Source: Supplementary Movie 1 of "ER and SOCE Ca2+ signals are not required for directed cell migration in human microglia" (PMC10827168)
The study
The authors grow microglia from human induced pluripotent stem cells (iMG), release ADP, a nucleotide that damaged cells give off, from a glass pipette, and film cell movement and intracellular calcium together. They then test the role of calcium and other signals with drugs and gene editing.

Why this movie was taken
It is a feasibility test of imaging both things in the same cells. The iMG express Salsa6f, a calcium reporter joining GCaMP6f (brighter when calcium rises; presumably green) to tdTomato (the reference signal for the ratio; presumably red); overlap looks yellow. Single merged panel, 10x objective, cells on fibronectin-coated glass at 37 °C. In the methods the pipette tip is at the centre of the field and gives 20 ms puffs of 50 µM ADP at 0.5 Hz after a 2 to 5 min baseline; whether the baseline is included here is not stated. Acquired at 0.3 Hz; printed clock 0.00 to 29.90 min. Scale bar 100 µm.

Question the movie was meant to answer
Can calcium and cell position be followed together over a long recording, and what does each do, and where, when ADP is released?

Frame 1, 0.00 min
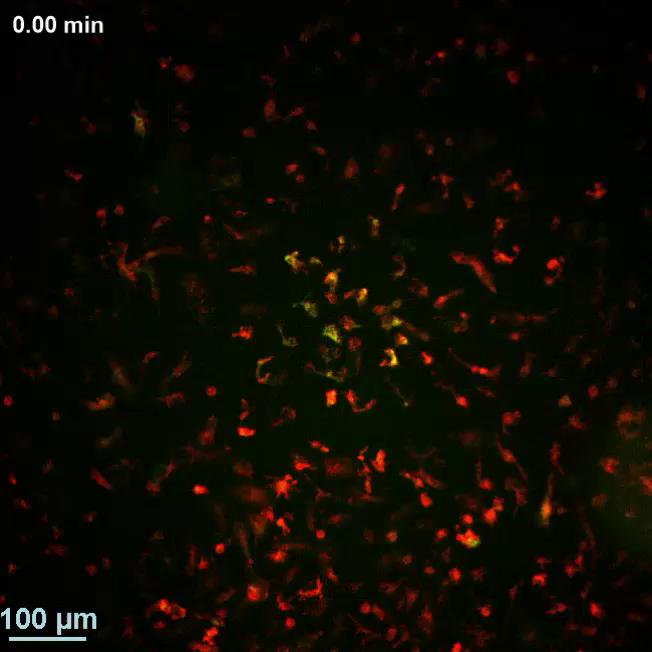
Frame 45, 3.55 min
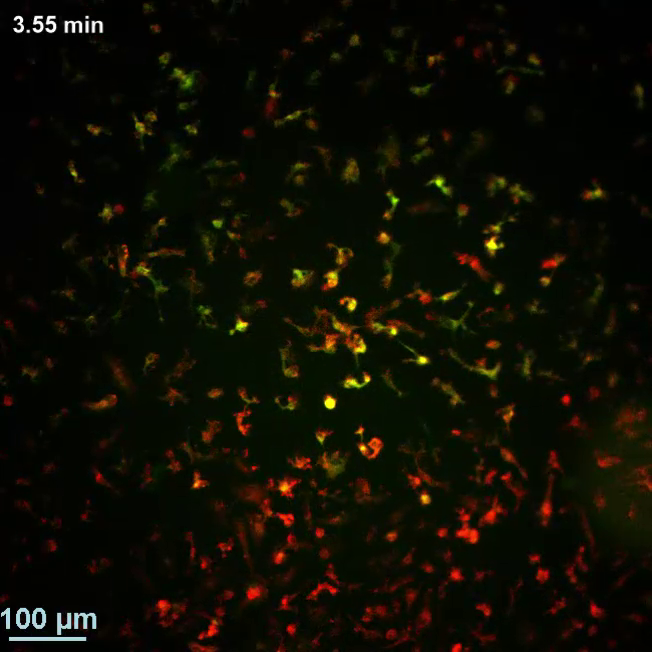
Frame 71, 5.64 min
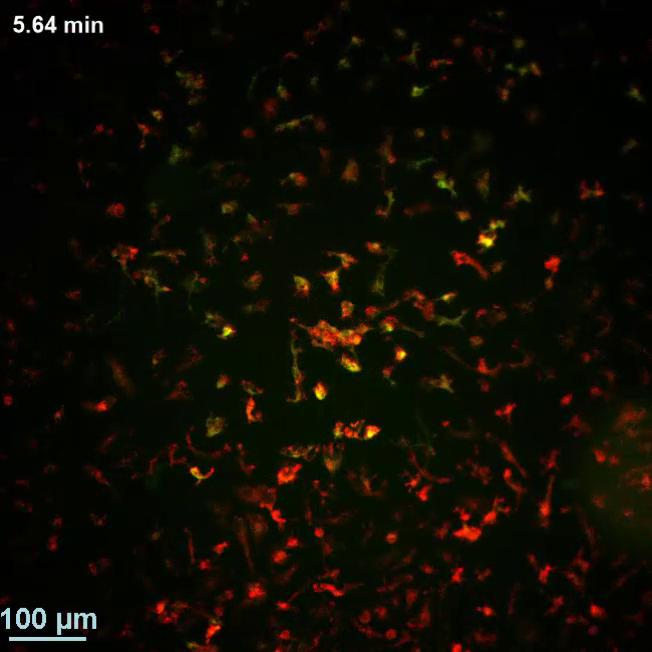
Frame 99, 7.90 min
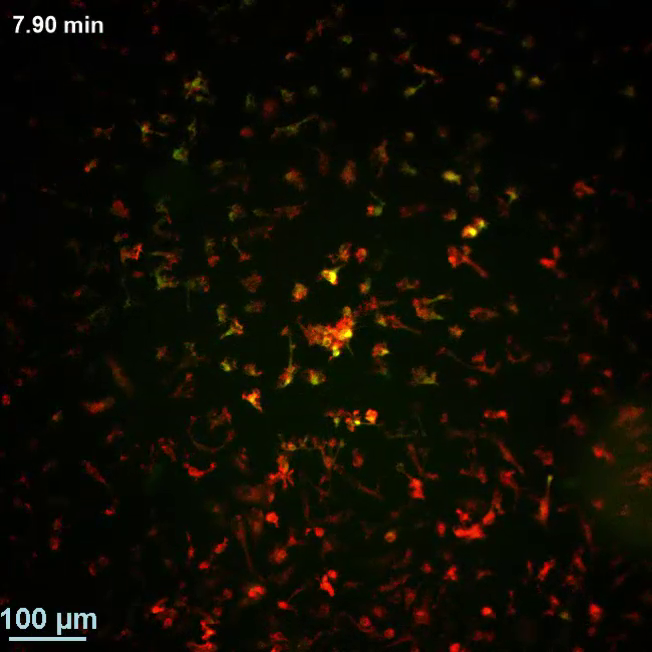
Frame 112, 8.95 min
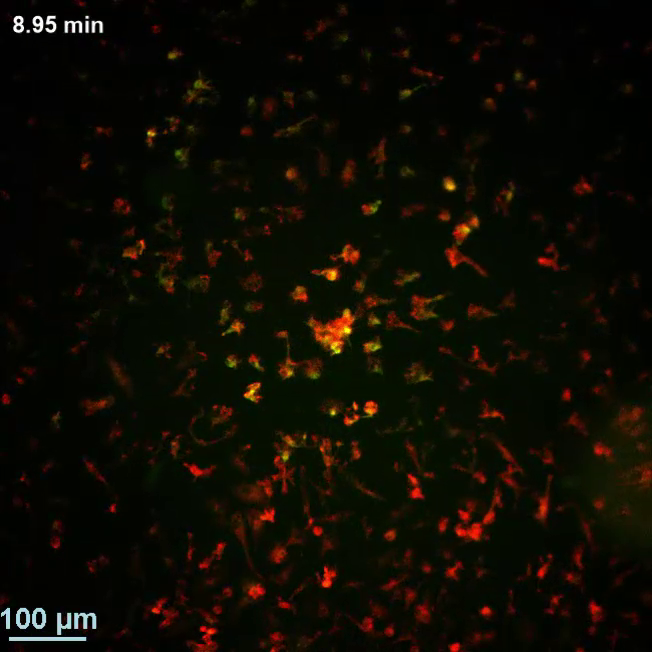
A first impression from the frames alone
A cell that seems to miss the shared ADP response and stay in place may be the later rhythmic spiker. Seen in frames: an elongated cell at this site stays tdTomato-dominated at 2.50-4.27 min (frames 32-54) while most neighbours are GCaMP6f-raised. An elongated cell is still at nearly the same place at 15-30 min while others have moved inward. The notes record single-frame spikes from a cell about 200 µm out, about every 35 s late in the movie, and frames 244, 302 and 371 show such spikes here. If it is one cell, it combines no clear ADP calcium response, almost no chemotaxis and a working internal calcium oscillator. That would separate receptor-driven from autonomous calcium signalling in a single microglial cell. Inference: low P2Y12/P2Y13 expression or a different activation state, with intact IP3-sensitive stores. Identity across the whole movie is not proven.

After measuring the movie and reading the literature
One microglia-like cell skips ADP response, pulses later
One elongated cell in a field of human microglia (one cell, one movie) did not join the sustained calcium rise that ADP set off in its neighbours and ended almost where it began, yet it fired 33 brief calcium spikes about every 30 seconds in the last 17 minutes of the film.

The tests that would prove an autonomous oscillator (ADP washout, receptor block, sham, marker stain, faster imaging) cannot be run on this movie. What follows is one cell.

When ADP is released most cells nearby show a calcium rise lasting many frames, and many crawl towards the pipette. One elongated cell about 205 µm out differs. The first reader could not prove that the early silent cell and the late spiker are the same. They are: the mask overlaps itself by at least 0.82 between all consecutive frames, and its tail is visible throughout.

At frames 28-36 it reaches a ratio change of 0.21, against 3.5-8.5 in 8 of 8 other objects in its sector, and shows no plateau. A wider box gave a false step by catching a neighbour. Later large spikes show that the reporter works. Between frames 159 and 371 it fires 33 times, median interval 29 s, CV 0.19, more regular than 5000 of 5000 random trains. The core band, counted from frame 100, is less regular (40 events, CV 0.36).

Several measurements limit the story. The cell moved about 15 µm in and returned, so it is not inert. Two strong ADP responders nearby also stayed put, so staying is not tied to missing the response. Non-responders are not spikers as a class: 3 of 10 stationary non-responders, this cell included, against 3 of 15 stationary responders. A front-to-rear spread appears in 6 of 21 events, two weakly, and none reversed, but the overall cross-correlation shows no lag.

Is it autonomous? Two weak rises before frame 28 favour this. However, cells near the centre are already bright at the start, so ADP leak is possible, and the strong train grows during ADP. Slow drive by ADP in a weak responder is nearly as likely. Low P2Y12/P2Y13 and store release are untested guesses, as is microglial identity.

The second movie has no calcium reporter. The source figures I viewed (1, 2 and 6) average calcium in 100 µm rings over 120 s, so this cell would vanish; neither version's text was found to describe it. Figures 3, 4, 5 and 7 were not opened. The nearest paper opened, PMC8906810, already has iPSC-microglia that fail to respond to ADP; spontaneous transients in a minority of microglia are also known. Left as new is their combination with a regular rhythm in one cell: a well-measured anecdote, worth a faster recording with receptor staining.

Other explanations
(1) ADP-driven (or breakdown-product-driven) oscillation in a weakly responsive cell, about 35%. For: amplitude grows over minutes of ADP; events at frames 43, 50, 57 and 65 follow the shared jump. Against: transients at frames 8-9 and 24, unless ADP leaked; the growth may also reflect changes in cell shape and thickness.
(2) A contaminating non-microglial cell (for example mesenchymal cells, which oscillate, PMC4203723, abstract only), about 15%. For: elongated, anchored, poor ADP response. Against: carries Salsa6f and extends and retracts a front. No marker available.
(3) A brief initial ADP spike missed between 4.84 s frames, about 5% as the whole story: it would not remove the missing plateau, which neighbours hold for many frames.
(4) Two different cells, under 2%.
(5) Aliasing of a much faster rhythm, under 5%: some events decay over 2-3 frames (159-161, 217-219, 225-227). Missed spikes could still make the true period shorter.
(6) Illumination or compression artefact, under 1%: local to the cell.
(These overlap: 3-6 concern the observation, 1-2 the cause.)
(7) Non-responders as a class are stationary spikers: not supported. Stationary non-responders 3 of 10 spiked (2 of 9 without this cell), stationary responders 3 of 15, moving non-responders 2 of 24, moving responders 16 of 87. In the 140-260 µm band 2 of 2 stationary non-responders reached 4 spikes (40 and 4), too few to generalise.

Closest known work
Nearest: PMC8906810 (opened at passages). Human iPSC-microglia, with a Salsa6f line; a reduced percentage of WT cells responds to ADP at low µM doses. Same: non-responders among iPSC-microglia. Left as new: a missed sustained ADP response and a roughly 30 s spike train in the same cell (n = 1).
PMC4424843 (opened at passages): mouse cortical microglia, spontaneous transients in 4% of resting cells in 20 min, 34% after LPS. Differs: in vivo, no regular train in an agonist non-responder in the passages read.
PMC7402678 (opened at passages): about a third of somata active in awake mice; extending processes most active. Differs: no ADP test of the same cell in the passages read.
PMC6386999 (opened at passages): spontaneous transients in 29-55% of cells depending on age, said to rely on P2 receptors and stores; in vitro mechanism disputed. Differs: no train tied to a missed ADP response.
PMC12424127 (opened at passages): published version of the source; nothing found on this cell.
Abstracts only: PMC4203723 (mesenchymal oscillations), PMC9868579 (model of microglial calcium waveforms), PMC5553643 (ADP waves in BV-2 cells).

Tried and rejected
Two-cell identity error: rejected. A fixed-box trace showed a false ADP step at frame 28 because it included a neighbour; a core band and a tracked mask removed it. Field flash: rejected with the spike map. Random timing: rejected for the 33 mask events from frame 159, not tested for the less regular core-band train (CV 0.36). Class claim: tested on 136 objects, not supported. Stationarity as a mark of non-response: not supported, two strong responders also stayed put. Fully stationary cell: corrected, it went about 15 µm in and back. Front-to-rear wave as a rule: no lag in the overall cross-correlation. First script failed on an import.

